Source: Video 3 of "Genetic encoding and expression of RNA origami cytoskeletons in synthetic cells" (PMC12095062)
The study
The authors work on synthetic cells without living cells. They enclose a DNA template and T7 RNA polymerase in giant unilamellar lipid vesicles (GUVs), supply nucleotides (rNTPs) from outside, and test whether designed RNA tiles (RNA origami) can be made inside.

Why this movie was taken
It tests a second RNA origami design, called S2T, under the rNTP trigger. The GUVs contain template, polymerase and the pore protein α-haemolysin, and were first kept 2 h in feeding solution with 6 mM Mg2+ but no rNTPs. The movie begins after 4 mM rNTPs are added, at 37 °C. Confocal time-lapse, one panel. Blue/cyan should be the membrane (DiD dye) and orange the RNA signal (DFHBI-1T dye, which fluoresces when bound to the iSpinach aptamer); these colours are taken from the paper's related figure, not stated for this movie. The clock runs 00:00 to 02:16, read as h:min, about 2 min per frame; the caption says 4 h. The vesicles in view differ between the first and last frames; the reason is not stated. Scale bar 30 µm.

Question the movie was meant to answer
Does the RNA signal inside and outside the vesicles change after rNTPs are added, and if so when and where?

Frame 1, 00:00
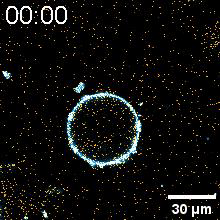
This synthetic cell is a lipid vesicle holding a DNA template and T7 RNA polymerase, but it has no nucleotide supply of its own. Its DiD-stained membrane forms a closed, nearly round shell about 44 µm across, with small lipid clumps or vesicles on and near it. An intact bilayer blocks charged rNTPs, so fuel must enter through α-haemolysin, a heptameric pore known to narrow to about 1.4 nm (PMC3913706). That should let nucleotides and Mg2+ through while retaining the double-stranded template and folded polymerase. Once fed, the polymerase should copy the S2T tile, which folds as it is made; its iSpinach aptamer then binds DFHBI-1T and makes the dye fluoresce. The signal therefore reports folded aptamer, not all RNA, and cannot by itself show that tiles have assembled.

The rNTPs have just been added, after two hours in feeding solution that held Mg2+ but no nucleotides, so the experiment asks whether fuel was the missing ingredient. The lumen starts sparse, yet already about two and a half times as rich in RNA-channel specks as the solution. With fuel only just supplied, this is probably a baseline: dye weakly lit by the enclosed template or protein, or light from the membrane above and below the plane. Transcription has to be judged against it. Faint grainy patches elsewhere are probably out-of-focus vesicles, and the whitish rim probably reflects channel overlap rather than RNA on the membrane. Pores are too small to see; a later luminal rise would be indirect evidence of them.

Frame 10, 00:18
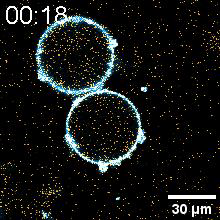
Eighteen minutes after feeding, neither synthetic cell shows a convincing rise in aptamer signal. The original vesicle's luminal specks fluctuate around their starting density without a significant trend, and the surrounding solution is equally unchanged. T7 polymerase can finish a transcript in seconds to minutes, so elongation alone probably doesn't explain the delay. More likely, rNTPs are still entering through a limited number of pores, or folded iSpinach remains below detection; poor aptamer folding is also possible.

The vesicle stays round, so adding rNTPs caused no osmotic collapse or rupture. Its section widens from about 44 to 45 µm, mostly in the first ten minutes, which could be slight swelling or a section moving nearer the equator. Lipid clumps sit on its rim from the start and shift position, probably carried by the fluid bilayer or by vesicle rotation.

A second GUV enters the plane as haze at 12 min and a broad ring at 14 min, then touches the first by 18 min, probably by drifting or settling. Both lumens remain separate, so this is contact without visible fusion. Its denser specks cannot be called new RNA, because its starting level was not seen and its broad rim adds off-equator membrane signal.

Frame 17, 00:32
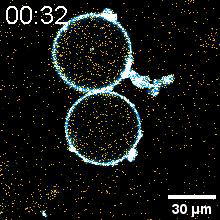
The original synthetic cell is probably beginning to make aptamer-bearing RNA. There is no burst, but from 20 to 32 min its luminal specks average about a fifth denser than over the first 18 min, more than frame-to-frame flicker explains, while the solution outside shows no rise. That fits the first folded iSpinach accumulating inside an intact membrane. A focus change could mimic part of it, but the rim is if anything sharper than at the start, which should bring less stray membrane light into the lumen. The partner's lumen is somewhat denser still, though its baseline is unknown. Slow nucleotide supply through the pores could explain the gradual start.

The newer vesicle slides around its neighbour until about 22 min, then creeps by only about a micrometre. Their persistent contact suggests weak adhesion, perhaps helped by Mg2+ bridging lipid headgroups, and the lumens remain separate.

From 20 min, a DiD-stained strand appears at the newer vesicle's side, becomes a clear chain roughly 25–30 µm long by 28–30 min, then bends. The vesicle does not shrink, so this is probably lipid debris or a membrane tether moving into focus; its whitish look is not evidence of RNA.

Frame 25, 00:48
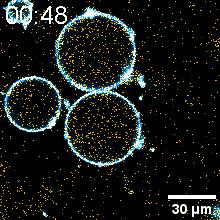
The original synthetic cell is now accumulating aptamer-bearing RNA. Its luminal DFHBI-1T signal climbs steadily across these minutes, averaging about half as much again as over the first 18 min, while the partner gains about a tenth over its 20–32 min level and the solution outside stays flat. The added signal is in the RNA channel, not the membrane channel, so stray DiD light does not explain it. That contrast fits transcription enclosed by intact membranes better than a general rise in dye background. It is slow and steady, as expected if trickling rNTPs limit the polymerase; without a no-rNTP control, dependence on the added fuel is inferred.

A third GUV, about 34 µm across, enters the plane at 42 min and drifts toward the pair, leaving a gap of about 6 µm. Its lumen is sparser than its neighbours', though still above the solution. At equal pore density a smaller vesicle should fill with rNTPs faster, so it may hold fewer pores or less template or polymerase.

The strand shortens abruptly by 34–38 min, leaving a stub, while its vesicle keeps its size. This supports lipid material leaving focus or detaching, rather than membrane drawn from the vesicle.

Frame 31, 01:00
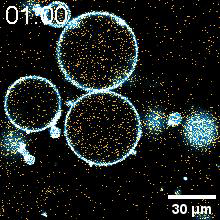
The paired synthetic cells keep adding aptamer-bearing RNA. Averaged over 50–60 min, both lumens are about a tenth or more denser in DFHBI-1T specks than over 34–48 min, although single frames flicker as much as that. The outside solution stays flat, so the product is retained or too dilute to detect outside. The smaller third vesicle, now in sharp focus, shows no gain. It sits at about the density the original vesicle had just after feeding, some two and a half times the solution. It therefore looks like a compartment with baseline signal and little or no transcription, perhaps short of pores, template or polymerase, and its flatness argues that dye or laser drift is not lifting the pair.

The three large GUVs stay round and nearly in place. The third has stopped drifting, perhaps settled on the chamber floor, with its gap still open, while lipid clumps shift along the rims. A vesicle about 17 µm across reaches the larger of the pair by 58–60 min. At 60 min DiD-rich discs suddenly appear beside the original. They are probably vesicles carried in from elsewhere and caught near their poles or out of focus, so their filled look is membrane signal rather than RNA.

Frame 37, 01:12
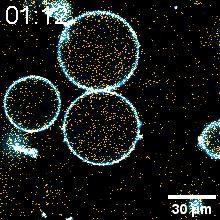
The larger of the paired synthetic cells still gains aptamer signal, by about a tenth over the previous interval, while the original's smaller gain is within flicker. By now the original's lumen is nearly twice as dense as just after feeding. The third vesicle holds its low level and the outside solution stays flat, so retained RNA in the pair remains the best reading. The original's slowing suggests that nucleotide supply, Mg2+ or active polymerase is becoming limiting; none of these is reported directly.

The DiD-rich discs were vesicle caps: by 62 min two open rings replace them, a GUV about 24 µm across touching a larger one. They drift away together, so they probably adhere weakly; the larger leaves view by about 68 min. At 62–64 min, with thin rims, the smaller one's lumen is speck-rich, while what can be seen of its companion is sparser, suggesting uneven loading of template, polymerase or pores. Its rim broadens from 66 min, so off-equator membrane signal may add to its later specks.

The three settled GUVs hold shape and place, so their membranes show no sign of rupture. The small vesicle beside the larger of the pair blurs out of focus without fusing visibly.

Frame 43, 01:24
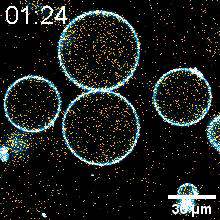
The original synthetic cell has nearly levelled off: its aptamer signal hardly changes from the previous interval, while its partner is slightly higher, within uncertainty. Both remain well above the third vesicle, whose lumen stays at its low level, and the outside solution stays flat. RNA made earlier is thus retained, but new synthesis has slowed, or is balanced by loss such as unfolding or degradation of the aptamer. The closed, unchanged outlines argue against rupture as the reason.

A fourth large GUV, about 35 µm across, appears beside the pair at 80 min, probably carried in by drift. It first looks speck-rich with a broad rim, then sparser as its rim sharpens by 84 min. RNA loss that fast without rupture is unlikely; more probably, its tilted off-equator membrane was adding signal. Lumens are therefore best compared when rims are thin, which leaves the broad-rimmed vesicle at the edge uninterpretable.

In focus, the newcomer is about twice as dense as the similar-sized third vesicle, so size alone doesn't set the signal; pore, template or polymerase loading could differ. Its lipid clump shifts around the rim within 2 min, consistent with vesicle rotation or movement along the fluid bilayer.

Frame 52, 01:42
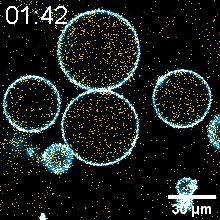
The larger synthetic cells hold an aptamer signal well above the solution and add to it only slowly. The pair's lumens average just 5–10% denser than over the previous interval. More telling is the lasting difference between vesicles: the third GUV stays flat at less than three times the outside level, while the similar-sized fourth is about twice as dense as the third and the pair is as dense or denser. All share one feeding solution and dye supply, so a rise in dye background should affect them alike; unequal pores, template or polymerase is more likely. Without a no-rNTP control, it remains inferred that the gain in the pair depends on the added nucleotides.

A vesicle about 20 µm across reaches the slightly smaller GUV of the pair, first as faint haze at 96–98 min, then a filled disc at 100 min and a thick ring by 102 min. This probably shows its pole, then a level nearer its equator, crossing the focal plane, so its bright specks are largely membrane signal. It touches without visible fusion, and the four large GUVs keep their round outlines.

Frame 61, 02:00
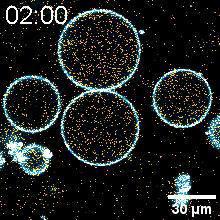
The large synthetic cells hold their aptamer signal. The original is level, and the slight gains in its partner and the fourth GUV do not exceed flicker. The third GUV stays at about half the density of the others and the outside solution does not rise, so unequal loading or pore number still fits best, with the RNA already made retained inside. With feeding solution still outside, a near-plateau suggests transcription itself has slowed, or that new aptamer is offset by loss; nothing here separates these.

The roughly 19 µm vesicle is more informative. By 106–108 min its rim is thin and sharp, as expected near the equator, yet even the centre of its lumen is denser in specks than the large GUVs. Some of this is probably luminal aptamer. Its higher surface-to-volume ratio would speed rNTP entry at equal pore density, although in so small a vesicle membrane just above and below the focal plane could still contribute.

That vesicle leaves its large neighbour between 104 and 108 min with lipid clumps still attached, so their contact was weak and reversible. Its rim broadens again from about 114 min, probably as it shifts off-equator.

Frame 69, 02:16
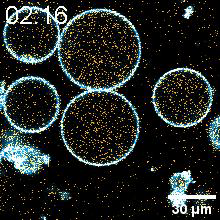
The synthetic cells end the movie with a retained but uneven aptamer signal and little gain since 120 min. The original vesicle's lumen is about twice as dense in specks as just after feeding, and its partner's is roughly 1.7 times its 20–32 min level. The fourth holds a similar level, the third stays at about half of theirs, and the outside solution does not rise.

A fifth large GUV enters at 130 min as a broad-rimmed edge and is an open ring about 34 µm across by 134 min, touching the larger of the pair without visible fusion. Its central lumen is sparse, closer to the third GUV than to the similar-sized fourth. That strengthens the case that pores, template or polymerase vary between vesicles. The speck-rich patch along its far rim probably reflects tilted membrane or attached lipid, not local RNA.

The roughly 19 µm vesicle becomes a filled, DiD-rich mass by 126 min, probably by shifting off-equator, so its apparent luminal aptamer can't be followed further.

Overall, aptamer accumulated slowly inside some intact vesicles, mostly in the first 70–80 min for the original, with none detectable outside. Without a no-rNTP control its dependence on the fuel is inferred, and tile assembly is untested here.

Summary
Each synthetic cell encloses DNA template and T7 RNA polymerase in a DiD-stained bilayer. α-Haemolysin pores should admit rNTPs while retaining polymerase and DNA; transcribed iSpinach then folds and lights up DFHBI-1T. At 00:00 the original vesicle's lumen already held about two and a half times the solution's sparse signal, probably a baseline. After a lag of roughly 20 min its aptamer signal climbed, fastest around 00:32–00:48, then slowed after about 01:10 to end near twice its starting density. Its partner rose more evenly, by about 1.7 times from 00:20–00:32 to the end. The third GUV (from 00:42) stayed at baseline level, the fourth (from 01:20) was about twice as dense as the third as soon as it was in focus, and the fifth (from 02:10) was sparse in its centre. This fits slow, retained transcription in some vesicles but not others. Newcomers probably drifted or settled in. The large GUVs that stayed in view remained round, with no visible rupture or fusion, so their membranes kept functioning as separate compartments.

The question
Yes inside, no outside. Inside, the aptamer signal roughly doubles in the original vesicle: compare 00:00–00:18 with 01:12 and 02:16. The rise begins at about 00:20–00:32 and has no sharp step. Its partner rises too; the fourth is dense on arrival but does not clearly gain. The third, at 01:00, 01:42 and 02:16, stays near the original's starting level, so it serves as a partial internal control: dye background or drift of the instrument should have lifted it as well. The added signal is in the RNA channel, not the membrane channel. Outside, no rise appears, so RNA is retained or too dilute to detect. In the same study's movie of iSpi tiles under the same trigger (Supplementary Video 4), lumens also brighten gradually over about 3 h, far more than the solution. No no-rNTP control is shown, so dependence on rNTPs is inferred, and tile assembly is untested. The clock stops at 02:16, although the caption says 4 h.

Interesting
First, similar-sized vesicles differ about twofold: at 02:16 the fourth GUV is far denser than the third and the centre of the fifth, despite shared feeding solution. The difference is well supported, its cause is not. Encapsulation in GUVs elsewhere averaged only 11.4 ± 6.8% (PMC10127275), so unequal template or polymerase is plausible; unequal pores could add. Labelling pores and template, then measuring many vesicles at their equators, would test it.

Second, the original's gain slows after about 01:10 although its partner continues longer. In bulk reactions iSpinach signal rose linearly over the measured time at 0.5–6 mM NTPs (PMC10991154), so slowing here may mean exhausted supply through the pores, falling free Mg2+, loss of polymerase activity or aptamer loss. A second feed with rNTPs or Mg2+ would separate these.

Third, every settled GUV's section widens: the original from about 44 to 47 µm, its partner from about 48 to 50 µm, the third and fourth by about 2%. Rims sharpen meanwhile, and a common drift in focal height of only 1–2 µm, for vesicles resting on the floor, reproduces the widths after 00:48. Osmotic swelling is therefore not needed, though not excluded; Z-stacks with and without rNTPs would decide.

Fourth, the original and partner stay touching from 00:18 to 02:16 without visible fusion, whereas a roughly 19 µm vesicle detached by 01:48. Mg2+ can make negatively charged GUVs adhere (PMC13108542), but whether these lipids are charged is not stated, and crowding or settling could suffice. Adding EDTA would test it.

